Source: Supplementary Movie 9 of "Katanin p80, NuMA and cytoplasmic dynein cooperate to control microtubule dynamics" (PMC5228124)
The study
The authors examine p80, encoded by KATNB1, a gene mutated in people with severe microlissencephaly (a small brain with abnormal cortical folding). They ask what p80 does to microtubules in dividing cells and in migrating neurons, using purified proteins, cultured cells, mouse embryonic brain, and human induced pluripotent stem cells (iPSCs) and brain organoids derived from patients.

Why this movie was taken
It belongs to a set of live recordings of mitosis in control and patient iPSCs. The cells here are patient iPSCs with biallelic KATNB1 c.1A>G, which yields a p80 lacking amino acids 1-56. DNA is stained with Hoechst 33342 (blue) and microtubules with SiR-tubulin (red). Cells were given 0.3 µM SiR-tubulin for 8 h, then 5 µg/ml Hoechst for 5 min, moved to fresh medium and filmed on an Olympus IX-83 microscope. The movie is a single panel with both colours overlaid. Frame interval, total duration and scale are not given.

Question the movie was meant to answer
How do the DNA and microtubules of a patient iPSC change over time when a mitotic cell is followed live?

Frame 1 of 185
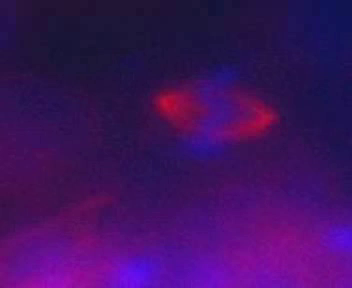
This patient iPSC has already built a bipolar spindle and gathered its chromosomes midway between the poles, so filming starts at or near metaphase. SiR-tubulin marks two converging microtubule arrays, each brightest at its pole. Hoechst marks a band of condensed DNA across the spindle's middle, with both ends reaching beyond the main microtubule bundles. The blur cannot show whether every chromosome is aligned.

Normally, kinetochore microtubules pull sister chromatids toward opposite poles, and the spindle checkpoint delays anaphase until all kinetochores are attached. Dynein and NuMA focus microtubule minus ends into poles. Katanin contributes too: its p60 subunit severs microtubules, while p80 regulates p60 and helps bring it to the poles. Here p80 lacks its first 56 residues, within the N-terminal WD40 region, so the movie tests whether a spindle made with this protein stays bipolar and separates its DNA.

Both poles are still focused, so the mutation has not prevented bipolar assembly in this cell. One pole looks more compact and brighter, which may only mean that the spindle is tilted in depth. The neighbouring colony cells are too defocused to stage. SiR-tubulin derives from a taxane and can itself slow microtubule turnover, so any delay will need comparison with control cells.

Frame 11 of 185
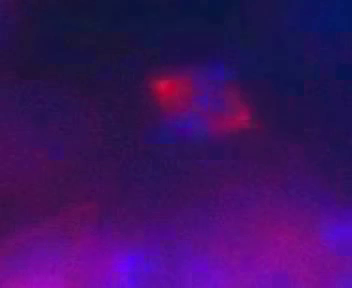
The spindle turns as a unit while the cell stays in metaphase: both poles swing relative to the neighbouring cells by roughly 10-15°, and the Hoechst-marked plate tilts the same way, still a single band between them. The chromosomes have therefore probably kept their microtubule attachments, and no sister separation is visible. The picture holds still and then changes in one step, so each recorded time point is probably repeated over several movie frames, and the speed of the turn cannot be read.

In other dividing cells, cortical LGN-NuMA-dynein pulls on astral microtubules and rocks the spindle like this, though SiR-tubulin shows no astral fibres here. The poles also lie about 15% closer together. One pole dipping in depth would explain this, as would a real loss of spindle length, and the coarse image cannot separate them. Such rocking also occurs in normal cells, so it cannot yet be assigned to truncated p80.

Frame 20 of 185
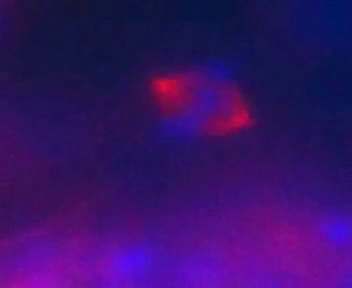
The patient cell is still in metaphase, and nothing about its spindle moves here: both poles, their angle and the distance between them are the same at the end as at the start. These frames repeat one recorded time point while the picture clears, so they show neither a pause in spindle movement nor a mitotic delay.

The Hoechst-marked DNA remains one oblique band between the two half-spindles, with no gap that would mark sister separation. A band held at the middle fits balanced pulling by kinetochore microtubules from both sides, but this blur could hide an unattached chromosome that keeps the checkpoint active.

The pole that looked weaker now shows a stronger SiR-tubulin signal, nearly matching its partner. Because this is still the same time point, the gain is the image sharpening and not new microtubule growth. It does make a lasting difference in microtubule content between the poles less likely.

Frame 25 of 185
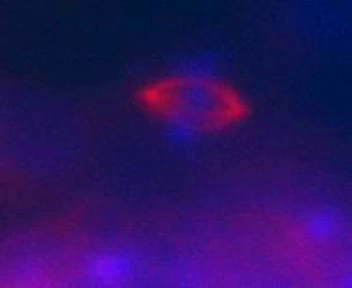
The spindle swings back while the cell remains in metaphase: its pole-to-pole axis turns about 13° in the opposite direction to the last turn and returns almost to its starting angle. The Hoechst-marked plate turns with it, and no gap opens between sisters. The neighbouring nuclei drift too but rotate only a few degrees relative to each other, so most of this turn belongs to the dividing cell. A spindle that rocks to and fro fits cortical dynein pulling on astral microtubules from alternating sides, though rolling of the rounded cell could do the same. The turn comes in one step, so its speed is unknown.

SiR-tubulin now traces two arcs joining the focused poles around a dimmer, DNA-containing centre, while the distance between the poles is practically unchanged. The spindle probably tilted closer to the focal plane; bundling of bridging microtubules is possible, but without DNA separation this is not evidence of anaphase.

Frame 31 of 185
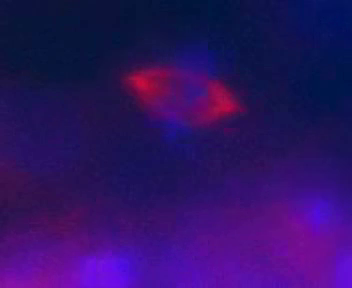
The patient cell is still in metaphase, and its spindle turns again as one unit. The pole-to-pole axis swings about 5-8°, and the Hoechst-marked plate tilts with it, staying a single band roughly perpendicular to the axis. This fits chromosomes still held by microtubules from both poles, with sister cohesion intact. The whole spindle also shifts slightly, but the nearby nuclei move too, so part of that is probably colony or stage drift. They do not follow the spindle's rotation, which fits cortical dynein pulling on astral microtubules, although rolling of the rounded cell remains possible.

The poles stay focused and sit perhaps 5-10% farther apart, which could be tilt or real lengthening; without a split plate it is not anaphase. SiR-tubulin looks denser in one half-spindle, but its straight inner edge is a compression artefact, so I would not infer a microtubule imbalance. The image again holds and then jumps, supporting repeated time points.

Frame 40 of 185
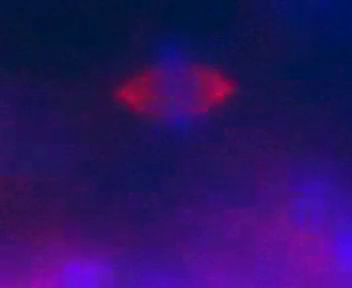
The cell is still in metaphase, and it has now swung its spindle back past the starting orientation. The pole-to-pole axis turns by nearly 20°, opposite to the last turn, while the line between two neighbouring nuclei turns only about 4°, so colony movement explains little of it. These alternating swings mean that the spindle is rocking and has not settled, either because cortical dynein pulls unevenly on astral microtubules or because the rounded cell is rolling. p80 loss could plausibly affect astral anchoring, but this one cell cannot show that, and metaphase plates in the study's control iPSCs also swing by up to about 20° between time points.

The Hoechst-marked plate turns with the axis and still crosses the spindle as one band, so the chromosomes remain mechanically coupled to it and no sister separation is visible. The distance between poles barely changes, so the slight lengthening noted last time has not continued, which argues against the start of anaphase. SiR-tubulin is now similar in both half-spindles, again giving no sign of a lasting microtubule imbalance. The new orientation appears in one step, so its speed remains unknown.

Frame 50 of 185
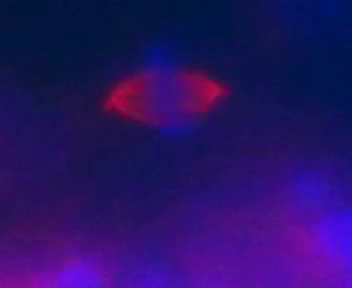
The patient cell remains in metaphase, but this time it moves its spindle sideways more than it turns it. The pole-to-pole axis rotates only about 3°, similar to the rotation of the line between neighbouring nuclei, so nothing here shows an independent turn like the earlier ones. The spindle's centre shifts by about a tenth of its length, partly toward the neighbouring cells, while some of their nuclei drift toward it. Stage movement alone cannot explain that; the whole cell may have shifted within the colony, or cortical dynein may have moved the spindle inside it. Without a visible cell edge, these cannot be separated.

The Hoechst-marked plate travels with the spindle and stays midway between the poles as one band, which fits balanced kinetochore pulling and intact sister cohesion. Pole separation changes by less than 5%, so there is no anaphase elongation. SiR-tubulin spreads more broadly around one pole, but a slight tilt could cause this, so I would not call it pole defocusing from truncated p80.

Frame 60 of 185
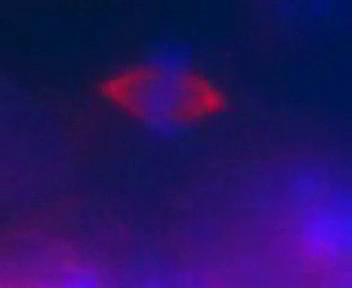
The patient cell turns its metaphase spindle again, so the small rotation last time did not mean that the spindle had settled. The pole-to-pole axis swings about 13°, while the line between neighbouring nuclei barely rotates and the spindle's centre moves only slightly. This is therefore mostly rotation within the dividing cell, or rolling of that cell, rather than colony drift. Uneven cortical dynein pulling on astral microtubules remains a plausible driver, but neither the astral fibres nor the cell edge can be seen.

The Hoechst-marked plate turns in the same direction and remains roughly perpendicular to the axis, as expected if kinetochore microtubules still couple it to both poles. Pole separation is essentially unchanged and no gap splits the DNA, so there is no sign of anaphase. Both SiR-tubulin arrays taper to focused tips, so the broadening noted last time did not last, which weakens any reading of it as pole defocusing from truncated p80. One pole is brighter again, probably through tilt or focus.

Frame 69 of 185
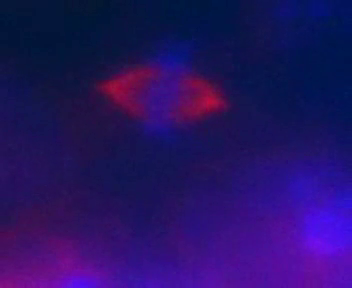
The patient cell holds its chromosomes in metaphase, and nothing measurable moves in this interval. The pole-to-pole axis stays within 1° and the distance between the poles within about 1%, because these frames repeat one recorded time point while the picture clears. They therefore say nothing about whether the spindle has settled.

The clearer view shows the Hoechst-marked plate as one undivided band within about 5° of perpendicular to the pole-to-pole axis. That is what balanced kinetochore pulling from two poles would give, and it leaves no room for visible sister separation.

SiR-tubulin tapers to a narrow tip at each pole. Both half-spindles are similar in strength, so truncated p80 is not visibly letting the poles splay apart here.

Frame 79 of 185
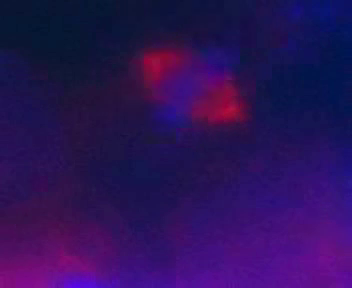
The patient cell remains in metaphase while its spindle makes its largest turn so far and also shifts sideways. The pole-to-pole axis swings about 4°, then nearly 20° more in a second step, which weakens any idea that the spindle was settling. Its centre moves by roughly a quarter of its length, mostly in that second step, while several neighbouring nuclei barely move. One nearby nucleus largely leaves the field earlier, so the colony is also rearranging, but not as a unit with this spindle. Uneven cortical dynein pulling could move and turn the spindle together, as could rolling or displacement of the whole cell.

The Hoechst-marked plate turns with the axis as one band, so chromosome attachment and sister cohesion probably persist. The poles sit about 6% closer, opposite to anaphase elongation and most simply explained by tilt. SiR-tubulin ends look blunter, but the image is newly refreshed and blocky, so this is not evidence of poles splaying.

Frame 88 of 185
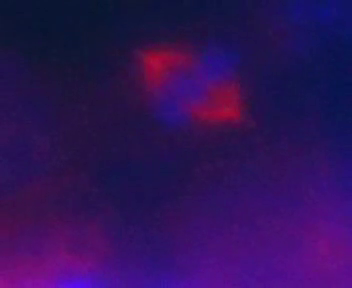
The patient cell holds its metaphase arrangement, and the spindle neither turns nor shifts measurably. These frames repeat one recorded time point while the image clears, so they do not show that the spindle has settled.

The Hoechst-marked plate now stands out as one continuous band between two wedge-shaped SiR-tubulin arrays, roughly 10-15° from perpendicular to the axis. Its ends lie outside the main microtubule bundles, as chromosome arms at a plate's rim often do. With no gap along the band, sister chromatids are probably still joined and pulled from both sides.

The poles remain about 6% closer than before the large turn, and the arrays stay somewhat blunt even in the clearer view. A spindle tilted slightly in depth would give both. The two arrays are still distinct and oppose each other across the plate, so truncated p80 still permits a bipolar spindle here. Faint signal just beyond one pole could be astral microtubules, but residual blur is as likely.

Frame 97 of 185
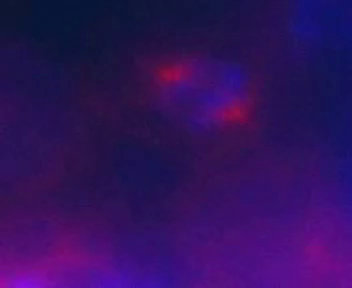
The patient cell's metaphase arrangement breaks up in one step. The Hoechst-marked plate becomes nearly 30% shorter along its length and about 45% wider along the spindle axis, with the clearest strand nearer one pole and a weaker patch toward the other. Its total Hoechst signal falls by only about a tenth, so focus loss explains little of this. SiR-tubulin shrinks from two wedges to compact polar spots and loses about a quarter of its total signal.

Early anaphase could do this, with separase cutting cohesin and kinetochore fibres shortening as they draw the sisters poleward. However, the polar spots sit about 15% closer together, and no gap separates two DNA sets. In another patient iPSC of the same study, anaphase gave two clearly separate masses, each against its own pole. A spindle tilted in depth would look shorter with a wider plate, but explains the microtubule loss less well. The plate may instead be loosening while the spindle begins to come apart; this view cannot decide.

The axis turns only a few degrees, though the spindle shifts slightly and a neighbouring nucleus moves independently. Two focal points remain, so truncated p80 has not visibly cost this spindle its bipolarity.

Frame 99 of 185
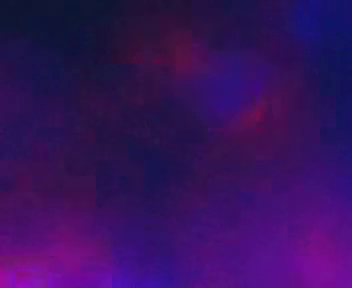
The patient cell is probably beginning to leave mitosis without having separated its sister chromatids. In one step the Hoechst-marked DNA becomes a single smoother, rounder mass, slightly larger and about a fifth less intense at its peak, while its total signal changes by less than a tenth. The same amount of DNA is therefore spread more loosely, as decondensing chromosomes would be. SiR-tubulin at both poles drops to about half its former contrast, as expected if spindle microtubules are disassembling. The decline is less certain in detail, because the image has just refreshed in coarse blocks.

The DNA shifts by about a fifth of the spindle's length while the neighbouring nuclei stay nearly in place, so this is not stage drift. The polar foci lie roughly 20% farther apart, on either side of the DNA. A metaphase plate turning to face the viewer would do the opposite, bringing its two poles together over the DNA, so tilt now fits poorly. Anaphase also fits poorly, because only one DNA mass is present and no second one lies at the other pole. In other cells, loss of cyclin B1 lets a cell decondense its chromosomes without segregating them, called mitotic slippage (PMC7098889); whether that happens here is a guess, and truncated p80 cannot be blamed from this view.

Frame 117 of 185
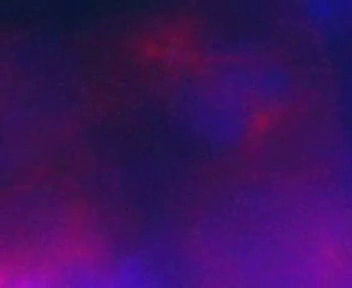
The patient cell continues to decondense its DNA as one body. The Hoechst-marked mass grows by about half in area and its peak signal falls by almost a fifth, while its total signal does not fall. A neighbouring interphase nucleus keeps its brightness, so bleaching or focus loss is not the main cause. The mass has two lobes lying across the pole-to-pole axis. Anaphase would separate DNA along that axis, so these are more likely lobes of one re-forming nucleus, or two incompletely parted sets, than segregated sisters.

The DNA lies nearer one SiR-tubulin focus, which is compact; the far one is diffuse, with a faint strand, possibly a microtubule bundle, reaching toward the DNA. The foci move apart in one further step and end over 40% farther apart than at the start, but no second DNA mass is resolved beside the far one. The spindle poles are therefore separating without carrying chromosomes with them. Elongation of a dying spindle or centrosomes drifting apart as it dismantles could both do this. The dim, spread arrays fit a spindle in disassembly, and nothing here ties the failure to truncated p80 rather than to the dyes.

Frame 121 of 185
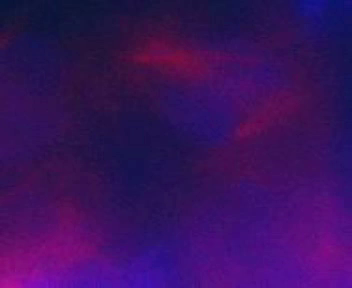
The patient cell's DNA spreads further while its former polar arrays stretch into long bundles. The Hoechst-marked mass grows by another fifth in area and dims in proportion, with its total signal unchanged, so decondensation is continuing rather than DNA leaving the view. It keeps its two-lobed outline with a fairly sharp edge on the side of the nearer array, which argues against simple defocus.

SiR-tubulin at the array nearer the DNA goes from a compact spot to a slanting streak, and the diffuse far array becomes a longer, brighter band along the other side of the DNA. Microtubules lying along a re-forming nucleus, instead of converging on a plate, would look like this and fit the return of an interphase array. A shift of the cell may add to it, because both arrays change together. The arrays sit about a quarter closer than before, so the lengthening in my last note was not sustained and did not part the DNA.

The faint strand from the far array persists along the edge of the DNA, making a real microtubule bundle more likely. The change comes too late in the loss of the spindle to be read as pole splaying caused by truncated p80.

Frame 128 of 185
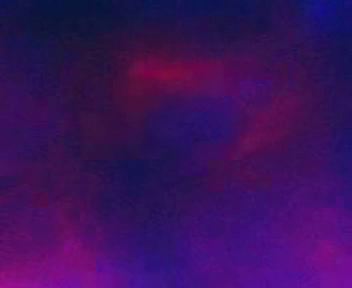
The patient cell moves its DNA and both microtubule arrays together in one step, again without parting sister sets. The Hoechst-marked mass and the far array shift the same way by about a fifth of the distance between the arrays, and the nearer array follows by less. The nearest neighbouring nucleus moves much less, so the cell or its nucleus has moved within the colony. The distance between the arrays grows by less than a tenth, within the blur, so there is no anaphase elongation.

The Hoechst-marked DNA remains one diffuse body, partly to one side of the line between the arrays and bordered by SiR-tubulin. Its intensity is as low as before, with no compact plate returning. A decondensing nucleus with microtubules along its surface explains this more simply than a metaphase plate turned face-on, whose poles should overlie its middle.

The faint strand I thought might be a bundle is no longer distinct. The image has just refreshed in blocks, so neither its loss nor the smaller apparent DNA outline can be read as biology, and nothing here can be assigned to truncated p80.

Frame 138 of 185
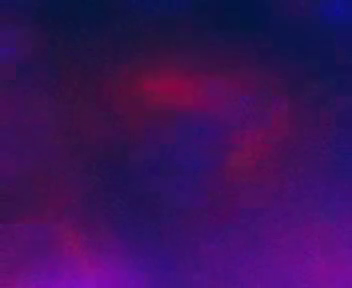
The patient cell now holds one large, dim DNA body with its microtubules wrapped around one side. The Hoechst-marked body covers roughly twice the area of the metaphase plate, and its brightness has fallen close to that of the neighbouring interphase nucleus, so decondensation is well advanced. Its total signal remains about what the plate had, so most of the chromosome complement is probably still in this one body. It is elongated and two-lobed, and no sister sets part toward opposite foci.

Before the step, SiR-tubulin showed a faint arc joining the two arrays around one side of the DNA, so the bordering I described last time is mostly one-sided. Such an arc fits interphase-like microtubules growing along a re-forming nucleus. In the step itself the far array shifts along with the DNA, and the arrays end roughly 10% closer, the opposite of anaphase elongation. Neighbouring nuclei also rearrange, but not in step with this cell, so stage drift alone does not explain the movement.

Two bright foci persist at the old pole positions and could be the two centrosomes, which no marker here identifies. A functional spindle is unlikely without a plate between them, but truncated p80 cannot be named as the cause.

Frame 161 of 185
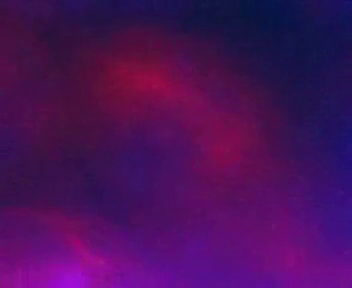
The patient cell joins its two microtubule arrays into one curved band around the side of a rounded DNA body. The band shifts in two steps, and in the second SiR-tubulin fills most of the gap between the former foci, whose spacing hardly changes. The cell's outer edge beside the band bulges smoothly, with no inward furrow, so neither anaphase nor cleavage is visible.

The one-sided arc has persisted and strengthened while microtubule signal also spreads through the surrounding cytoplasm. This is what an interphase network rebuilding around a nucleus would do, and the DNA body keeps its large size and becomes less elongated beside it. Mitotic exit without segregation therefore remains the best reading. A tilted spindle fits poorly, because no plate has returned and the microtubules bridge the foci around the DNA and not through it.

The Hoechst signal also fades further, by about a third in total. The neighbouring nucleus loses contrast over the same steps, so this part is probably focus, bleaching or a changing background, not more decondensation. The nuclear envelope itself is not labelled, and truncated p80 cannot be blamed from this view.

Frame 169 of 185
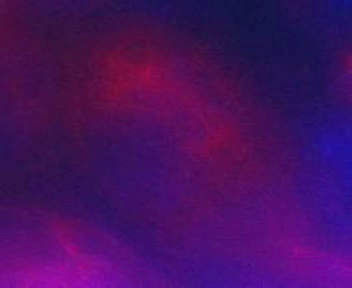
The patient cell keeps its one-sided microtubule arc beside a single DNA body, and again no sister sets part. After a long hold, the arc shifts in a single step by about a tenth of the distance between the two SiR-tubulin foci or slightly more. A microtubule bundle in a neighbouring cell moves a similar distance in roughly the same direction, so part of this is probably shared colony drift. The line between the foci turns only a few degrees and their spacing hardly changes, so there is neither a new spindle turn nor anaphase elongation.

The Hoechst signal beside the arc stays dim and even, forming an oval about the size of a neighbouring nucleus with no compact plate returning. A persistent arc along a persistent oval fits a cell that has returned to an interphase-like state without dividing. The oval's edge is soft and no envelope marker is present, so a fully re-formed nucleus is likely but not proven.

A neighbouring nucleus moves into view beside the cell, so the colony is still rearranging. Nothing here ties the arc to truncated p80.

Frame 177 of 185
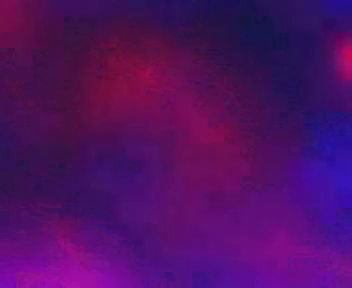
The patient cell keeps one DNA body beside its microtubule arc, and the arc's second focus becomes broader as tubulin signal spreads around the DNA. After a hold, one step leaves the first SiR-tubulin focus in place at the same brightness, while the other is no dimmer but reaches farther past its old position. The step has just redrawn the image in coarse blocks, so its exact shape is uncertain. Microtubules extending along the nucleus and into the cytoplasm would fit the interphase-like array already building.

The Hoechst-marked body shifts away from the arc by about a fifth of the distance between the foci, yet stays whole, with no compact plate, no paired sister sets and no visible furrow. A nucleus sliding under its microtubule cap would look like this, as would a shift of the cell relative to the focal plane. Exit without segregation remains the best reading.

A strongly SiR-tubulin-labelled structure in a neighbouring cell moves further into view, while another neighbour's bundle barely shifts, so the colony is rearranging unevenly rather than drifting as a whole. The spreading cannot be assigned to truncated p80.

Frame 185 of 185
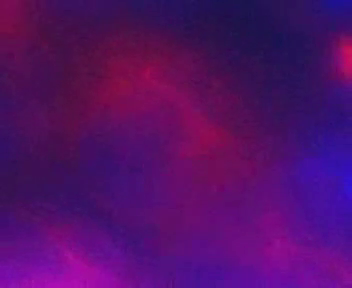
The patient cell ends the movie with one large DNA body capped by a one-sided microtubule arc, and no separated sisters. Nothing moves over this interval; the view only clears. SiR-tubulin shows a fine strand running from a small bright point at one focus to a compact wedge at the other, with weaker signal spread through the cytoplasm around it.

The Hoechst signal beside the arc resolves into a broad, even oval, about the size of the interphase nucleus next to it and far larger than the metaphase plate. A strand can also form between two daughter cells as a midbody, but here only one DNA body is present and the cell edge is not pinched. Two foci on one side of a nucleus are more easily read as centrosomes with interphase microtubules between them. The nuclear envelope and centrosomes are not labelled, so that identity is a guess.

Overall, this cell held a focused bipolar spindle, rocked it repeatedly, then lost its plate and let its chromosomes spread into a single nucleus-like body without a recognisable anaphase or furrow. It has probably left mitosis undivided, with a doubled genome. Unknown timing, possible dye effects on microtubules and a single cell prevent pinning this on truncated p80.

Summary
In a dividing cell, kinetochore microtubules hold sister chromatids between two focused poles until the checkpoint lets separase release them. Katanin p60, guided to the poles by the WD40 domain of p80 (PMC5668312), trims microtubules there. This patient cell, whose p80 lacks residues 1-56, already has a focused bipolar spindle and a midzone chromosome band at frame 1. Through frame 88 it stays in metaphase while the spindle rocks to and fro, with swings of nearly 20° by frames 40 and 79, and the Hoechst-marked plate turns with it. At frame 97 the plate becomes short and wide, and the spindle loses about a quarter of its SiR-tubulin signal. From frame 99 the DNA forms one smooth mass that grows to roughly twice the plate's area by frame 138. Its peak signal halves while its total stays about the same, and a neighbouring nucleus does not fade over those frames. The polar arrays dim, stretch along this mass and join into a one-sided arc by frame 161, which remains at frame 185. No opposite-moving sister sets or furrow appear. The movie holds about 19 recorded time points, each repeated over several frames, and the interval is unknown, so no durations can be given.

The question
The movie answers most of the question. It clearly shows condensed DNA held as one band across a bipolar, rocking spindle (frames 1-88). It then shows that band loosening (frame 97) and the DNA spreading as one body while the spindle is dismantled (frames 99-138), ending as a nucleus-like oval under a microtubule arc (frames 161-185). Exit from mitosis without segregation is the best reading. Focus loss alone would not enlarge one body with a defined edge while keeping its total signal. A plate tilted face-on should have its poles over its middle, but here they flank the DNA. The authors' caption also describes reversal of chromosome condensation, with aborted cytokinesis; no furrow is visible here, so the movie supports the first more directly. It does not show why division failed, how long metaphase lasted, or that truncated p80 was the cause.

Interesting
First, the cell appears to undo mitosis from an apparently normal metaphase plate. Mitotic slippage, in which cyclin B1 falls although sisters never part, would explain it (PMC7098889); so would a furrow that regressed unseen, as happens when katanin p60 is inhibited in rat cells (PMC3841192). I am fairly confident of decondensation without segregation and unsure of the mechanism. Cyclin B and securin reporters, a membrane marker and DNA content would separate these.

Second, outcomes differ within the patient line. In the study's Movie 8 a cell splits its DNA into two masses, and in Movie 10 the spindle collapses into one aster. The defect may therefore lower the reliability of division without blocking one fixed step. This is a guess from single cells; counting outcomes in many control, patient and p80-rescued cells with little SiR-tubulin would test it.

Third, the spindle rocks more than its neighbours move (frames 11-79). The study's captions report that full-length p80 stops dynein-driven microtubule gliding while the truncated form does not, so unrestrained cortical dynein could pull harder on astral microtubules. However, metaphase plates in its control iPSC movie also swing by up to about 20°. I am sure of the rotation, not of any link to p80; NuMA and membrane markers in 3D, with matched frame intervals, would test it.

